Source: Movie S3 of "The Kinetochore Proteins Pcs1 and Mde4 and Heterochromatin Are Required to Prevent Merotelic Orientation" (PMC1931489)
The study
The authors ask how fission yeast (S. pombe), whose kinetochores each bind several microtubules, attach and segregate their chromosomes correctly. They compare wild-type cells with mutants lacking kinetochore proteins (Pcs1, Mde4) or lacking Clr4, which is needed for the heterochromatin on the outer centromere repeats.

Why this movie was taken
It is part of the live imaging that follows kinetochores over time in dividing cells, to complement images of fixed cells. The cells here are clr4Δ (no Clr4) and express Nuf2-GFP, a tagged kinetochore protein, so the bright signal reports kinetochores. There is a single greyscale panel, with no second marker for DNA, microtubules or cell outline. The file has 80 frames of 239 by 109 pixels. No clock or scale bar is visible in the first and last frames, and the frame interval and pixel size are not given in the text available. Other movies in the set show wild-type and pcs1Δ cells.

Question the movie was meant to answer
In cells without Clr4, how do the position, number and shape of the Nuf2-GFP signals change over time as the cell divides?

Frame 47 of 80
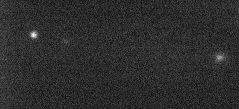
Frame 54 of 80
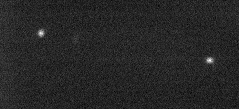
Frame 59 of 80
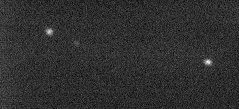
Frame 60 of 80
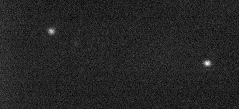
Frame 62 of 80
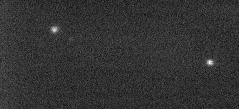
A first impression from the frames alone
The laggards merge as if released, yet the patch waits about a dozen frames before moving poleward. Seen: the two faint foci are separate through about frames 37-41 and are one patch by frame 46 (frame 44 in the notes). The patch then keeps or slightly widens its gap to the near cluster until after the recoil, and approaches only from about frame 57. If the merger meant loss of the far-pole pull, as the notes suggest, a kinetochore still pulled by the near pole should have been drawn in at once. Inference: the merger may not be a microtubule release, the near attachment may be non-pulling at this stage, or the chromosome arms or envelope bridge may hold the patch until spindle breakdown.

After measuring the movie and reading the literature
Snapped-back lagging kinetochore waits minutes before moving poleward
In one dividing yeast cell, a chromosome attachment site stretched between the two poles snapped back into one spot, yet stayed about 2 micrometres from its nearer pole for about six minutes and moved in only after the spindle had recoiled.

The cause cannot be tested here: there is no tubulin or DNA channel, no wild-type movie was opened, and the long wait was seen in 1 cell and in 0 of 3 other movies where merger and movement could be judged.

What is seen is solid for that cell. A faint lagging kinetochore in a clr4-deleted cell appears as two Nuf2-GFP foci. They lie 12-15 px apart through frames 37-43 and about 6 px apart at frame 44, with no dependable second focus in 47-52. Since the far pole cluster goes out of focus then, I checked the light: near-position flux rises from 0.108 to 0.200 of the cluster while the far position loses it and the total is unchanged. The far half snaps back onto the near half within one 30-s interval, and the patch rounds over some three minutes.

The gap to the near cluster drifts from 32 to 35 px between frames 44 and 55, then closes at about 0.37 um/min from frame 56. The spindle recoils in frames 51-56, so movement begins as recoil ends, about six minutes after merger. The near focus was already almost stationary relative to its cluster in frames 29-43, with the same slight outward slope, so merger changed nothing measurable on the near side.

Hence absence of movement does not show absence of release, as the first reader suggested. My preferred account, at 40%, is loss of most far pull on a kinetochore whose near attachment no longer shortened. Residual far attachment is a strong rival: the patch compacts fully only at 52-53 and some far-box signal persists to frame 55. A chromosome or nuclear tether also remains open.

Other movies limit the claim. In S1 the gap shrinks as the halves join. In S4 the patch pauses one or two minutes, then moves at about 1.2 um/min while the spindle is still elongating at a length like that in S3. In S6 movement follows within about two frames, with rough tracking. S5 never resolves. So neither late anaphase nor spindle breakdown is a general requirement.

The source paper says the halves recoil and reunite perhaps when connections to one pole break, allowing movement. Fig. S8C, which matches this movie despite the S8A label, shows the merged dot away from the pole at 22:30 and 27:00 and beside it at 31:30. The delay is visible there but unmeasured. The likeliest earlier fission-yeast papers could not be opened. This is a real, modest, single-cell qualification of known behaviour.

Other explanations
(1) Incomplete release, about 30%: a residual far attachment balances the near pull until the spindle collapses. For: axial elongation at 44-48, full compaction only at 52-53, far-box signal 0.034 at 52-55 then 0.006+-0.022 at 56-59. Against: isotropic at 49-51, and the near gap does not fall as the patch rounds.
(2) Chromosome arms, sister entanglement or a narrow nuclear bridge hold the chromatid until breakdown, about 22%. For: timing with recoil, slight outward drift. Against: no direct signal; not testable here.
(3) Lower tension with both attachments kept, about 5%. For: the split narrowed earlier (about 8 px in frames 19-27) and re-widened. Against: no sustained re-splitting over 12 frames.
(4) Focus or autoscale artefact, about 3%: flux is conserved and near flux doubles.
The first reader's premise that a near-pulled kinetochore 'should have been drawn in at once' is an assumption: it fits S1 and roughly S6, S4 only after 1-2 min, and not S3, where the near side was static before merger.

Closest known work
Nearest opened: PMC1931489 (source). Same cell, same merger-as-release idea. Left as new: the measured six-minute wait in this one cell, its start at the end of spindle recoil, and the near gap unchanged by merger.
PMC8629432 (opened, selected passages): human anaphase kinetochores lag, merotely can stretch them, Aurora B promotes correction; the passages read do not treat a pause between release and movement.
PMC5966435 (abstract only): microtubule occupancy and force favour merotelic segregation in human anaphase.
PMC2768833, PMC3283983 (recalled fission-yeast anaphase merotely papers): not available, so untested and could already describe this. Pidoux 2000 (source reference S12): not found.

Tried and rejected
Defocus loss of the far focus: rejected by flux doubling at the near position. Duplicate frames or drift: none in the window; gaps are relative to the near cluster. 'Release is always followed by a long wait': 0 of 3 other movies. 'Early release moves at once, late release waits' (my earlier idea): withdrawn, because S4 moved at L 172-183 px, overlapping S3. 'Movement needs spindle breakdown': 3 of 3 others moved without recoil. S6 tracking jumps between the outer cluster and a second laggard, so its delay is rough; S1 loses the laggard into the cluster after frame 15. The first kymograph of other movies crashed and had a seed offset, redone in a check.

